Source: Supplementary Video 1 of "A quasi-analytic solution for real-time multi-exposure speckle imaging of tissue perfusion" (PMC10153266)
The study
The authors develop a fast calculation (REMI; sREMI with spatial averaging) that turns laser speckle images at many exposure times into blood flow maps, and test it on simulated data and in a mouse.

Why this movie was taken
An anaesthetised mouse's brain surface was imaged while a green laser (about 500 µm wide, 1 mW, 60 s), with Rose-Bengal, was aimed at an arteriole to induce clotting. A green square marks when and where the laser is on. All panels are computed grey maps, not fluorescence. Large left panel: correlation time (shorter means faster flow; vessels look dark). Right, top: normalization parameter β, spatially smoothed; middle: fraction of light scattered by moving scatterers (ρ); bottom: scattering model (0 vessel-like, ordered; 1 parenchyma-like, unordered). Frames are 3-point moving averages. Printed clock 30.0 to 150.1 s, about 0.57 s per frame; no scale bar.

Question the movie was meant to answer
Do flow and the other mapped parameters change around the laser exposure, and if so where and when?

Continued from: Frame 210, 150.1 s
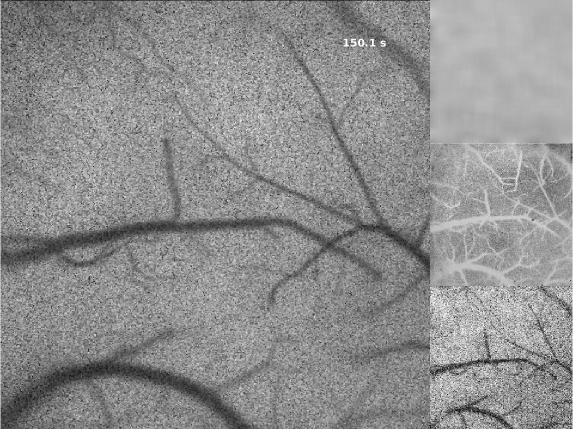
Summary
Pial arterioles and venules feed and drain the cortex, while capillaries exchange oxygen and glucose in the tissue between them. The maps read the red-cell motion that keeps this supply going. From 30.0 s to about 62 s, before the laser, the trunk, upright branch, fork, large curved vessel and the oblique branch beside the broad upper vessel all carried fast blood. The laser was on from 63.2 s until 121.0 s. Excited Rose-Bengal is known to make singlet oxygen, which injures endothelium and recruits platelets. About 13–15 s after onset, ρ began to fall around the branch point of the oblique branch, probably the targeted arteriole. Its finest twigs then faded from the correlation-time map, and by 117 s the branch itself had lost nearly a fifth of its contrast. ρ was lowest near 121 s and had recovered only about a third by 150.1 s. The branch stayed continuous, so flow was reduced rather than stopped. Meanwhile the parenchyma's scattering reading and β swung together over the whole field before, during and after exposure, probably through exchange between fitted values.

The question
Yes, the mapped parameters change locally after the laser. The place is the oblique branch, its side twigs and the tissue around their junction; the marker, drawn at the same spot in the sister movie, shows only when the laser is on. ρ falls from about 77 s, correlation time lengthens in the twigs from about 80 s and in the branch more slowly, and the tissue there loses its more ordered reading by about 100 s. None of this was present before exposure, and it outlasts the light. In the 2 mW sister movie the same branch disappears from the correlation-time map within about 10 s of onset and a deeper low-ρ patch forms, so the 1 mW response looks like a milder version. In other mouse strokes, static scattering also rose in the core and the occluded arteriole shifted toward unordered motion [PMC7673709]. Clotting is the probable cause, but the maps show moving scatterers, not platelets, so constriction or swelling remains possible. β shows no comparable local change, and the trunk, upright branch, fork and curved vessel keep flowing.

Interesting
First, the tissue's ρ and the smallest twigs change before the branch does, and recover least. Small vessels may clog first, or the beam, about 500 µm wide, may injure the capillary bed directly. Confidence is moderate; two-photon imaging of labelled platelets and red cells would show which.

Second, a small vessel between the field edge and the trunk's near end, far from the target, weakens during exposure, is lost from correlation time at about 117–121 s, stays outlined in ρ, and returns from about 145.5 s. A passing stall, constriction or spreading vascular reaction could do this; one recording cannot tie it to the laser. Confidence in the event is high and in its cause low; repeats without Rose-Bengal would test it.

Third, the parenchyma's ordered reading returns irregularly, often about 10–15 s apart. Vasomotion near 0.1 Hz, described in anaesthetised rats [PMC12715225], could contribute, but the reading follows β closely (correlation 0.89) and vessels hold position, so fitting exchange is likelier. Recording breathing, pulse and vessel diameter would separate them.

Fourth, the trunk and a forked vessel appear to cross, both staying dark beyond the crossing, with a low-ρ spot nearby from the start. An arteriole may pass over a venule, disturbing the fit. Confidence is low; oxygen-saturation imaging and a dye transit would show whether they connect.

